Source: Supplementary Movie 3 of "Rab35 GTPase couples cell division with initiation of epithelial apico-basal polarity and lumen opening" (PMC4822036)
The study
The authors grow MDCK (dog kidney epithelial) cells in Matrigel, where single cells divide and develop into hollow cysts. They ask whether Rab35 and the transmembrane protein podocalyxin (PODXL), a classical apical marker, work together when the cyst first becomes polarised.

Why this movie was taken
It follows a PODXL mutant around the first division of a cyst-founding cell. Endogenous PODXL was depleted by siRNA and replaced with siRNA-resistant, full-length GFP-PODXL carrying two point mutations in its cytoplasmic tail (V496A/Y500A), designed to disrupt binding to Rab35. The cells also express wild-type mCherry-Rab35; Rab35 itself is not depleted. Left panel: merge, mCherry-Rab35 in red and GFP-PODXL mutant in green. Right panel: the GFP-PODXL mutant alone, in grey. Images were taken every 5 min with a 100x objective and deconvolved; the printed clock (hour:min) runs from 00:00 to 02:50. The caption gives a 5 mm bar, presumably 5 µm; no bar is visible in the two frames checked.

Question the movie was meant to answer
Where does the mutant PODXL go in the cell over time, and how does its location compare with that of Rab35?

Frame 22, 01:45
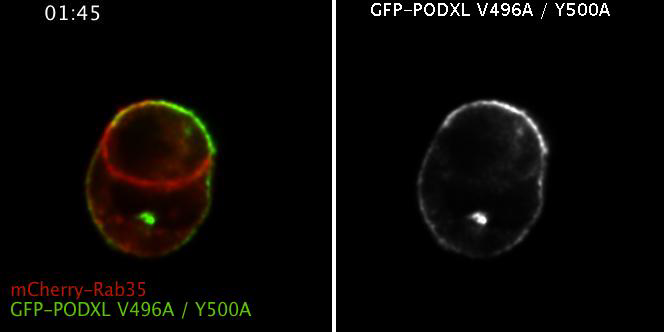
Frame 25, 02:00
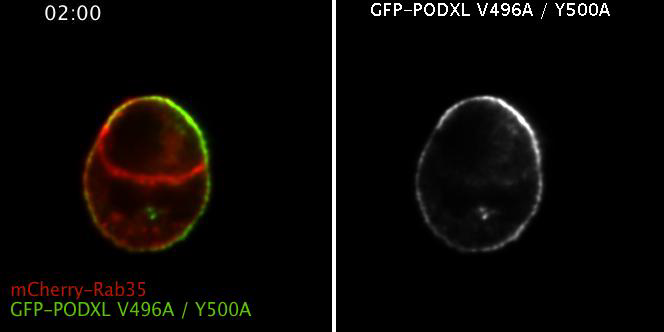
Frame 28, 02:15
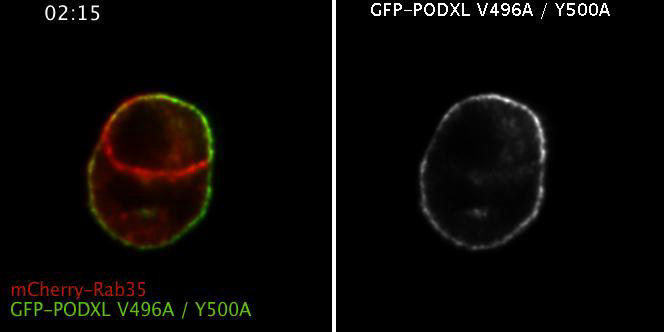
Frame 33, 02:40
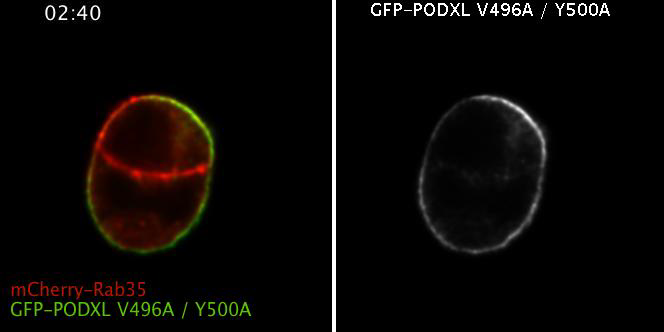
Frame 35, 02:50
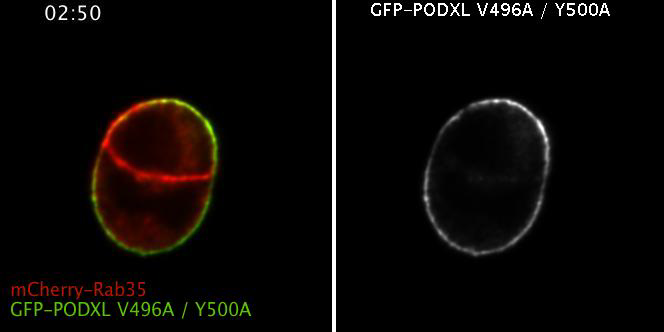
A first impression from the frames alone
One spot on the contact keeps receiving Rab35 and traces of mutant PODXL, like an apical initiation site that never matures. Seen: a Rab35 bump or haze appears on the lower daughter's side of the contact at about 02:05-02:15. It stays at roughly the same relative place until the end, and weak PODXL appears there repeatedly (about 02:15, 02:30, 02:35, 02:45) and fades again. The notes treated these as separate brief events; read together they suggest one persistent site. Over the same period the lower daughter's distal store disappears. Known: wild-type PODXL collects at one focal site around the midbody before the lumen opens. Inference: the site cue (midbody, docking machinery, or a compartment pressed against the interface) may form normally while mutant cargo is tried there and not retained. That would separate choosing the site from capturing the cargo. A membrane fold or a perinuclear endosome beside the contact could look the same.

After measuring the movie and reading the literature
Faint mutant-PODXL specks recur near one contact spot
In one cell pair, a faint speck of the misrouted apical protein is the brightest point just under the boundary between the two daughter cells at about the same place in 5 of the last 10 frames, but Rab35 on the boundary is not repeatedly concentrated there, so it looks more like cytoplasm and passing vesicles beside the nucleus than a lumen-start site that failed to mature.

What cannot be tested comes first: there is one mutant cell pair, one plane, and no midbody, polarity or Rab11 marker. The site test that could be run, Rab35 enrichment on the membrane, came out against the first reader's interpretation.

Wild-type PODXL is carried to one place on the first contact between daughter cells, where the lumen will open. The first reader proposed that such a place also forms in the mutant, receives Rab35 and traces of mutant PODXL, and never matures.

I straightened the contact in frames 9-35 and measured both channels. In 5 of the 10 claimed frames (28, 31, 32, 34, 35) GFP is brightest at about 0.43 of the contact length, a few pixels into the lower daughter; in the other 5 it is brightest elsewhere. Only 3 of 10 are clear foci. Within the strip of cytoplasm holding the signal, recurrence is modest (p=0.04 for the claimed range, p=0.013 for frames 28-35, uncorrected), and a site fixed from frames 28-31 ranks high in 3 of the 4 later frames. This is weak recurrence, not a steady spot.

The Rab35 bump is real and in frames 27-30 exceeds all earlier frames, which counts against calling it old haze. But it lies under the contact, a weaker haze is there from frame 9, and by frames 31-35 it is back in the earlier range. Rab35 on the membrane at the site is 0.87-1.23 of the contact median with no repeatable peak. In the wild-type movie a similar measurement finds one site, near saturation in GFP from frame 20, with Rab35 at 1.16-1.64; the two ratios are only roughly comparable.

Red and green haze vary together, as perinuclear cytoplasm would. The compact foci are brighter than haze, so a few endosomes are needed too; their identity is inferred. The lower daughter's store shrinks over frames 24-31 and lay roughly under the later specks, but nothing was followed from one to the other.

The paper reports that the mutant is not delivered to the presumptive site and shows what appears to be this cell in Fig. 4h without marking a contact spot. Supplementary Fig. 1 shows Rab35 and ZO-1 beside the bridge before PODXL arrives, so choosing the site and capturing cargo are already distinguished there, and in the CD13 paper. What is left as new is a faint intermittent focus in one cell.

The immature-site reading is possible but unlikely (about 10-12%). Z-stacks of several mutant cells with a midbody marker and ZO-1, filmed for longer, would decide it.

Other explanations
1. Site formed but mutant cargo not retained (first reader), about 12%. For: modest recurrence, and a relative position (0.43) not far from the WT site (0.29-0.43 over time). Against: no repeatable membrane Rab35 peak, maximum elsewhere in 5 of 10 frames, no marker. The only bridge-like remnant visible, a red dot in frames 3-9, is at the right edge of the contact (identity inferred).
2. Recycling compartment relocating to the contact side of the nucleus and dispersing, about 15%. For: the store shrinks over frames 24-31 and specks appear from 28 at similar x. Against: nothing was followed between the two places; specks are much dimmer (up to 53) than the store (125-252 in frames 18-27).
3. Tilted contact, fold or focus change, about 8%. For: single plane, shape change near frame 28. Against: a fold should brighten red where green brightens, which does not happen repeatedly.
4. Bleed-through or compression: unlikely for GFP (separate grey panel; foci do not follow red contact peaks). The blocky red copy of the green store is probably compression leakage.

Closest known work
Nearest: PMC4822036 (source, opened): AMIS markers and Rab35 precede PODXL; the mutant is not delivered. Left as new: only a faint, intermittent GFP focus near the contact in one mutant cell.
PMC8338993 (passages opened): in Caco-2, CD13 marks the apical site before Rab35 and Rab11; without CD13, Rab11 endosomes are misplaced and Par6 stays peripheral. Same separation of site and capture; different cell line and perturbation.
PMC4976216 (passages opened): midbody recruits the AMIS, cingulin tethers FIP5 endosomes, its loss scatters gp135/PODXL. No PODXL tail mutant.
PMC13547361 (passages opened): AMIS specified before apical cargo arrives; Rab35 knockout did not noticeably perturb lumens.
PMC11609601 (passages opened): Cdc42 is needed for apical vesicle delivery to the contact, not for endocytosis.
PMC7360740 (search result only): IRSp53 regulates RAB35 and the nascent lumen.

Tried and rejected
Whole-contact shift test (p<0.001) also rewards a fixed cytoplasmic wedge, so wedge-confined and held-out tests are used instead. A store measurement in a check caught the right-hand membrane and was redone; the a check store box was not used. The peak search in a check was often dominated by the right-hand edge. The WT control found its known site with a similar but not identical measurement: Rab35 was read at the GFP peak pixel there and averaged over 7 positions in the mutant, so the two Rab35 ratios are only roughly comparable. Not run: whether foci follow the nuclear edge; a quantified version in Movie 2. Midbody position could not be measured.

